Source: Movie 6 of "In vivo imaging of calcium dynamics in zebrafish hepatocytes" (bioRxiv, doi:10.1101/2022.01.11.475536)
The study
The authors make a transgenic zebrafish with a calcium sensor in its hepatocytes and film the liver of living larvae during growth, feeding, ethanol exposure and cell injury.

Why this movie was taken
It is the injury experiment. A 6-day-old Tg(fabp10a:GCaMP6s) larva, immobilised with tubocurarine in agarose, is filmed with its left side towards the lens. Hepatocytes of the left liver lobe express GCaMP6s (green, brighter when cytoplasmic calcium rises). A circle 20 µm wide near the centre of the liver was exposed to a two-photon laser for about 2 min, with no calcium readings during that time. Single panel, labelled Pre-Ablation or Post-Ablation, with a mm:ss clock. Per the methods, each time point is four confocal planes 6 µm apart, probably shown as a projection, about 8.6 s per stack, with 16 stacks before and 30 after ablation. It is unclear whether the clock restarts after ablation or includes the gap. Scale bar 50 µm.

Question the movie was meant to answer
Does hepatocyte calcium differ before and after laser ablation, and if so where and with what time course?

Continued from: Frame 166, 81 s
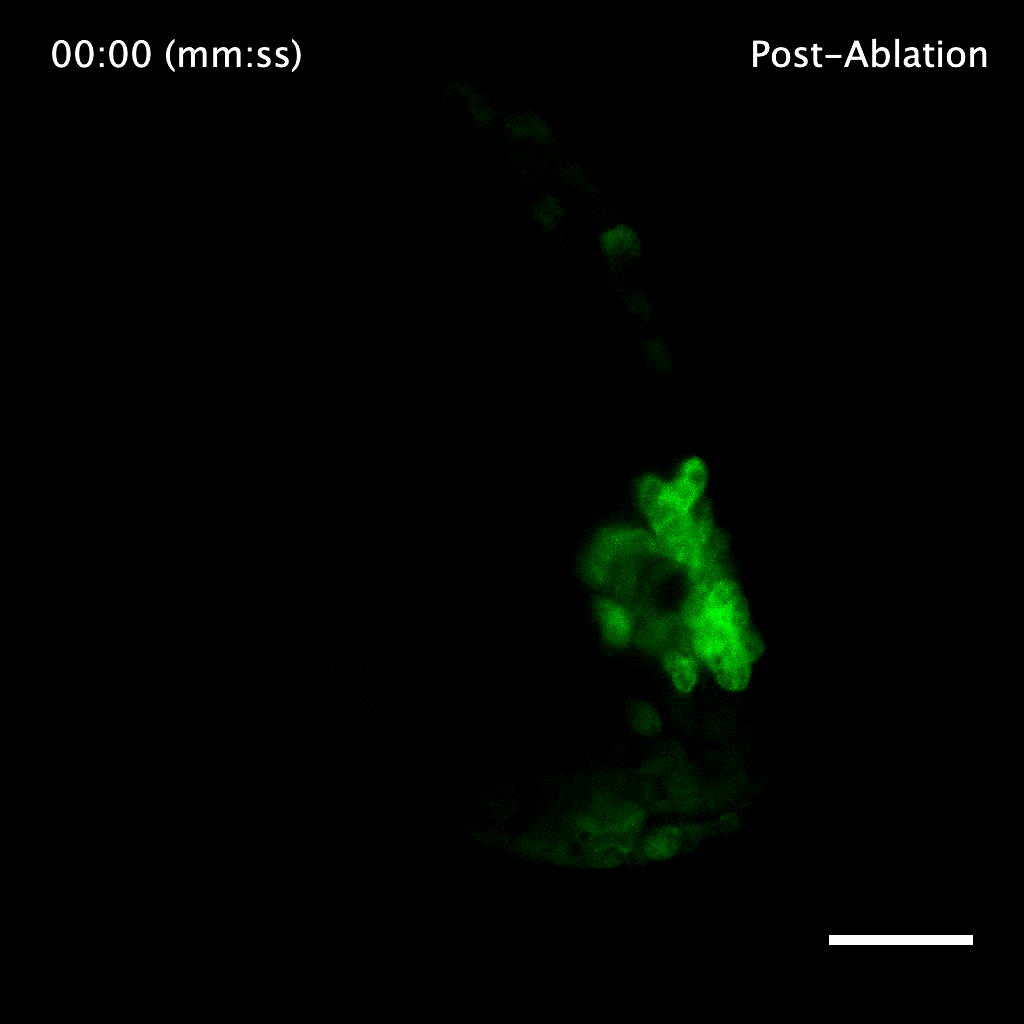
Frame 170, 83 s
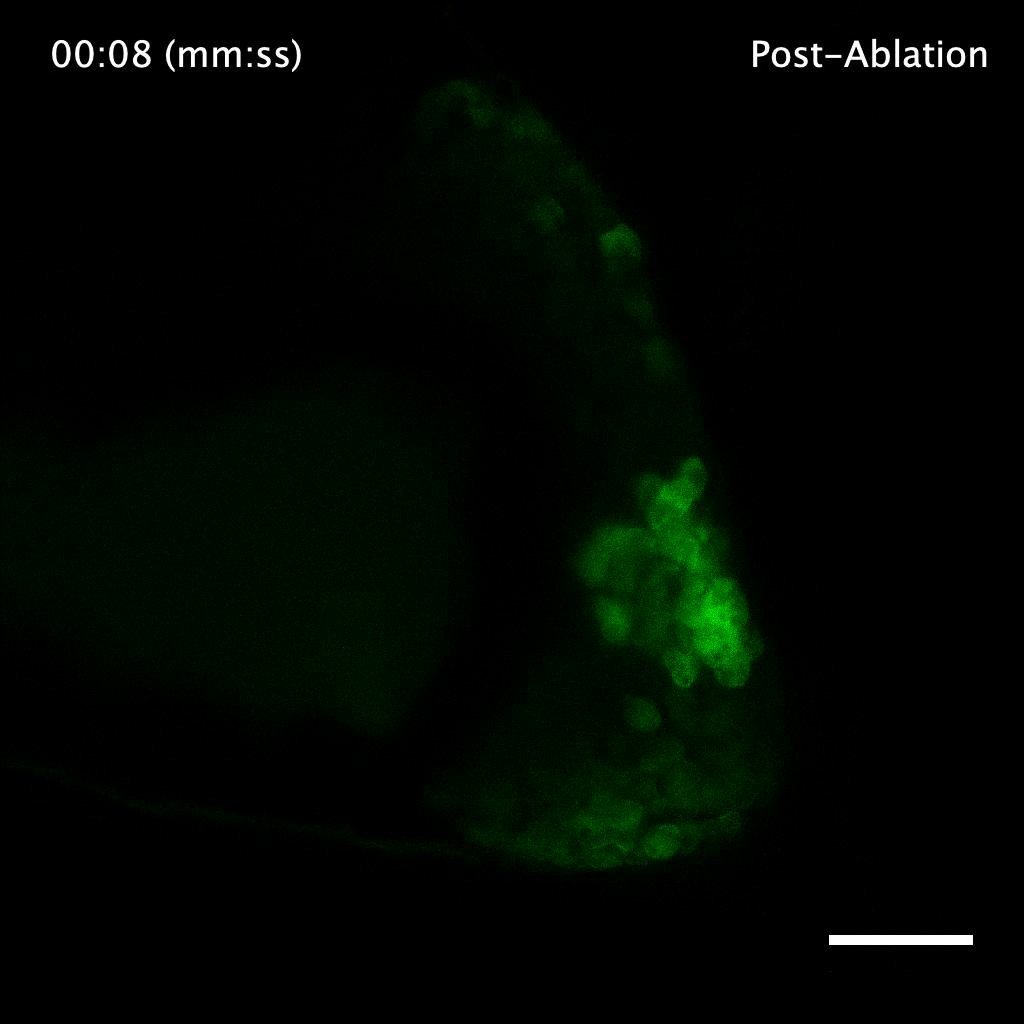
The wounded region is clearing calcium rather than passing it on. Over 8 s on the movie's clock, GCaMP6s falls in almost every responding hepatocyte: by about half at the tip of the arm pointing away from the polar cluster, by a third or more in the rest of the arm, the rounded inner cell and the cells nearest the polar cluster, and least in the core of the outer-margin group and the far inner edge. No new cells join, and the oval cell does not brighten, so an outward wave is unlikely at this point. The faint glow elsewhere in the lobe is not a calcium response, because the non-hepatocyte structure beside it brightens too, as it did at the start of baseline.

The dimming cells are probably pumping calcium back into the endoplasmic reticulum and out across the plasma membrane as ATP or IP3 falls. The brighter core may still be receiving signal, or leaking calcium. One interval cannot exclude a pause between pulses.

The target does the opposite: the dark spot in it has shrunk, and its floor has become clearly brighter. The oval cell is steady, so a general focus change is unlikely, but neighbours sagging into the gap, cells from another depth, or unbleached sensor diffusing in could each do this. It is not evidence of repair.

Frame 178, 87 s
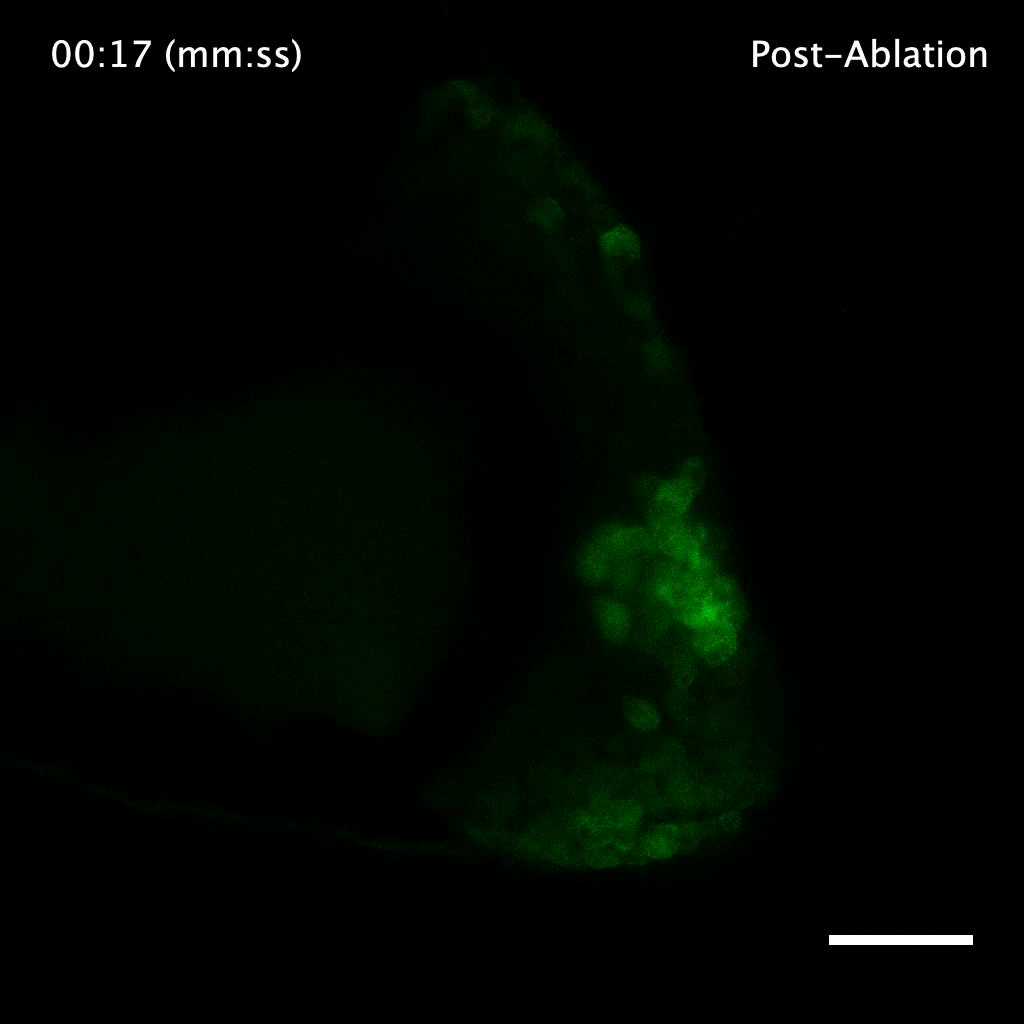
The hepatocytes around the wound keep clearing calcium, and the most distant responders recover first. Over another 9 s on the movie's clock, GCaMP6s falls sharply at the tip of the arm, at the end of the patch nearest the polar cluster, and in the rounded cell facing the oval cell, which is now nearly at baseline. The outer-margin group is dimming too, leaving a smaller bright core. The oval and marginal cells hold steady, so bleaching or a general focus change is unlikely.

This order fits a signal fading with distance: ATP diluted or broken down, or IP3 too weak to keep calcium stores releasing, would let pumps win earliest at the edge. Laser wounds in fly embryo epidermis likewise resolve from far to near (PMC3629559).

The irradiated circle stands apart. Its dark half nearly doubles in brightness and the dark spot is gone, with a compact bright spot in its place, while the cells between it and the core merely hold their signal. Damaged cells taking in calcium could contribute, but they would need sensor left to show it. Cells or debris shifting into view, or unbleached sensor spreading from above and below the beam's focus, explain the filling equally well, so it cannot be read as a new calcium response.

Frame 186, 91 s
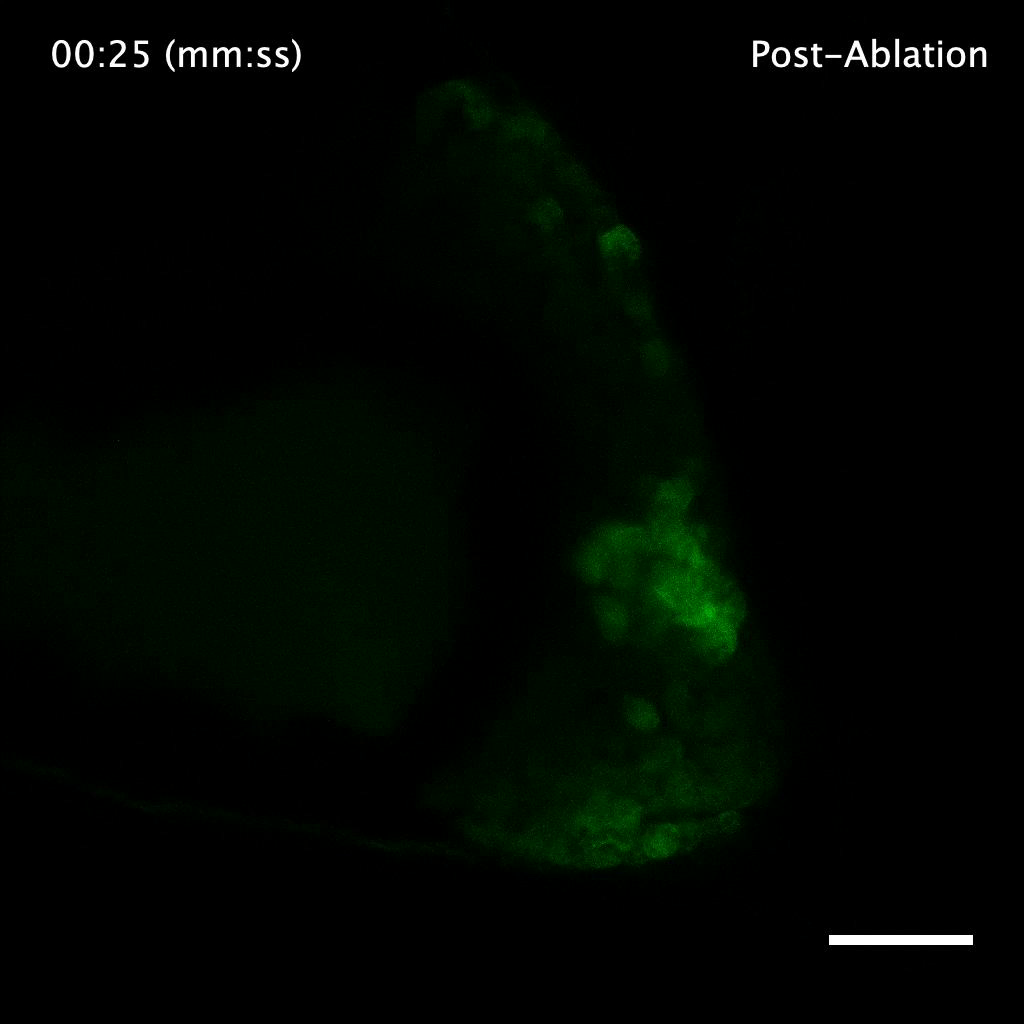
The calcium response keeps shrinking toward the wound. Over 8 s on the movie's clock, GCaMP6s almost disappears from the cell at the tip of the arm and drops in the arm behind it, in the rounded cell on the inner side of the patch, and in the faint cell between the patch and the oval cell. The oval and marginal cells hold steady and no new cell lights up, so this is still recovery from the edge inward, with no second pulse or wave.

The hepatocytes between the target and the outer margin, in contrast, stay bright and merge into a more even patch, while the group on the target's inner side changes little. Sustained calcium there could come from leaky membranes, ongoing ATP or IP3 signalling, or pumps short of energy; the movie cannot tell these apart. Their blurred outlines may reflect swelling or damage, but a small depth shift is equally plausible, so they do not show that cells are dying.

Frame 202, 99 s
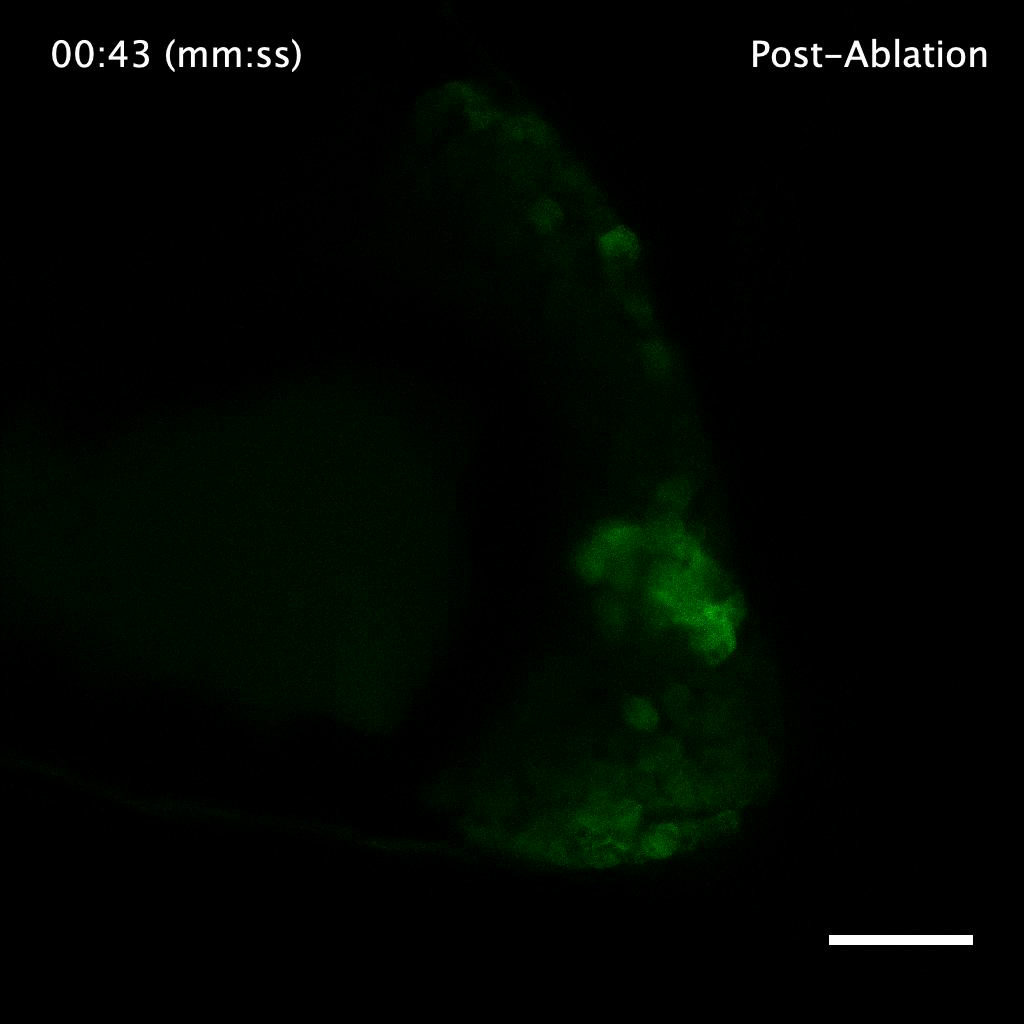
Hepatocytes around the wound no longer behave as one fading group. Over 18 s on the movie's clock, the arm pointing away from the polar cluster and the rounded inner cell keep clearing calcium and now retain only about a tenth to a seventh of the rise they had when recording resumed. At the outer margin, the cells nearest the polar cluster pause instead: they brighten slightly in the first 9 s, by roughly a tenth to a fifth, and slip back to about where they started by the end, while showing clearer outlines and a dark, nucleus-like centre. The inner group also stops falling, and no new cells join.

The pause could be renewed IP3-driven release or calcium entry, for example through store-operated channels, balancing the pumps for a few seconds. A local depth shift that sharpens the cells would look the same, and although the oval cell is steady, a change this small does not establish a second pulse or oscillation.

This qualifies my edge-inward account: the rounded cell recovers before marginal cells that lie farther from the target, about 30 µm against 20 µm, so distance alone does not set duration. Differences in ATP receptors, gap-junction coupling, pump capacity or membrane damage probably contribute.

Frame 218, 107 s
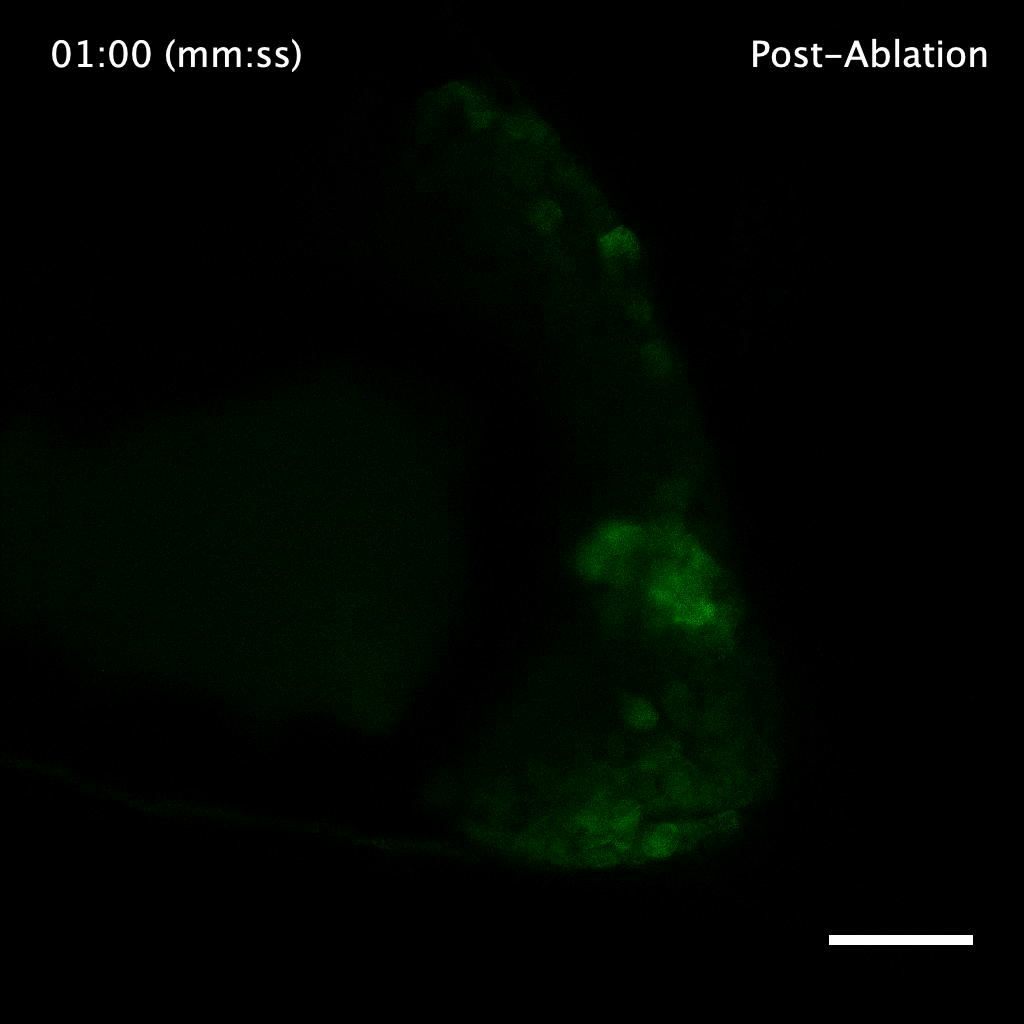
The outer-margin hepatocytes nearest the polar cluster have ended their pause and now clear most of their remaining calcium. Over 17 s on the movie's clock, their GCaMP6s signal above rest falls by roughly 35–45% in the first 8 s and by about 60–80% in all, leaving them a little above baseline. The oval cell stays steady, which argues against a general focus change. A pause followed by a fast fall fits a source of calcium, either store release or entry, that held on and then stopped, letting pumps win. The preceding rise was too small to call a separate burst, so one prolonged response remains the simpler reading.

The arm also dims further, to a little above background, and no new cell lights up, so the response is again retreating toward the wound. The patch between the target and the outer margin stays brightest, though it shrinks and dims somewhat, while the inner group declines only slightly. These slower cells probably have leaky membranes, weakened pumps or continued local ATP signalling. Their gradual decline suggests that at least some can still remove calcium, although loss of sensor through damaged membranes would look similar.

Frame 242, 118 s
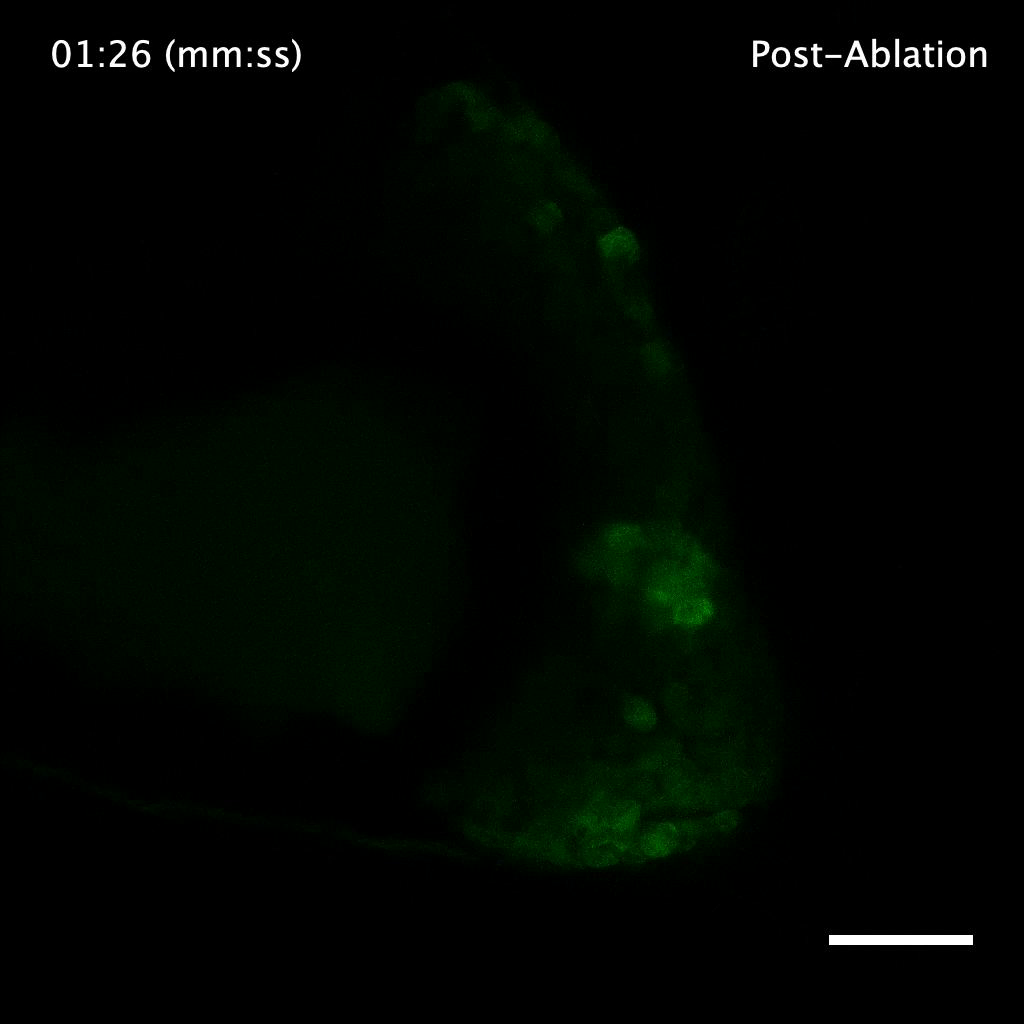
The slower hepatocytes beside the wound are now lowering their calcium too, leaving one cell clearly behind. Over 26 s on the movie's clock, the inner group dims step by step and keeps only a small brighter spot, while the patch between the target and the outer margin fades more slowly. The last outer-margin cells toward the polar cluster sink to baseline, the oval cell and distant marginal cell hold steady, and no new cell responds.

The inner group's smooth decline, without a second rise, fits fading ATP or IP3 signals, or a sealing membrane leak, letting pumps catch up. Sensor loss could still mimic this.

The holdout, about 13 µm wide at the patch's edge facing the polar cluster, keeps its brightness and stands out with a dark, probably nuclear centre. Sensor still held outside the nucleus argues against gross rupture. A small leak, continuing calcium entry or weak pumps could each keep its calcium high.

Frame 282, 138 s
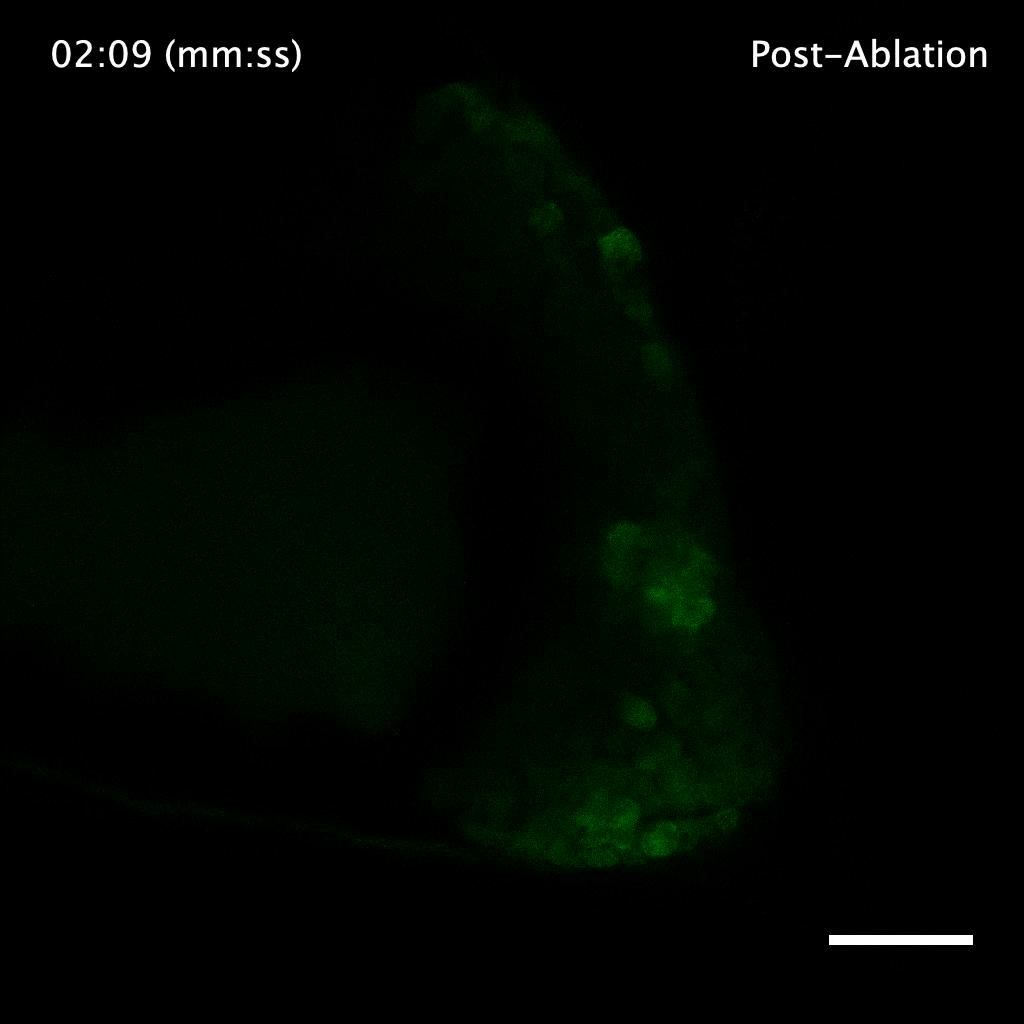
The last responding hepatocytes are still recovering, and the holdout no longer stands apart. Over 43 s on the movie's clock, its GCaMP6s signal above rest falls by about 40% towards that of its neighbours and its dark centre becomes indistinct, so its high calcium was prolonged rather than fixed. The patch between target and margin loses about a quarter to two-fifths as well. The inner group retreats at its edge away from the outer margin, leaving one rounded cell still visible. The bright zone is now about 40 µm across, and no wave or second pulse appears.

The oval cell and distant marginal cells change little, so bleaching is unlikely to explain the fade. Earlier responders recovered within tens of seconds; this slower tail fits pumps working against a persistent leak or lingering ATP signalling. In cultured cells, small laser holes seal within about 5–7 s (PMC7895973), so a leak lasting this long would mean larger damage. Gradual sensor loss remains possible, and the holdout's blurring could reflect swelling or a small depth shift, so neither survival nor death is settled.

One feature does not follow this decline. A compact spot inside the irradiated circle keeps its brightness while the hepatocytes around it fade, which suggests damaged material or trapped, calcium-saturated sensor rather than a cell regulating calcium.

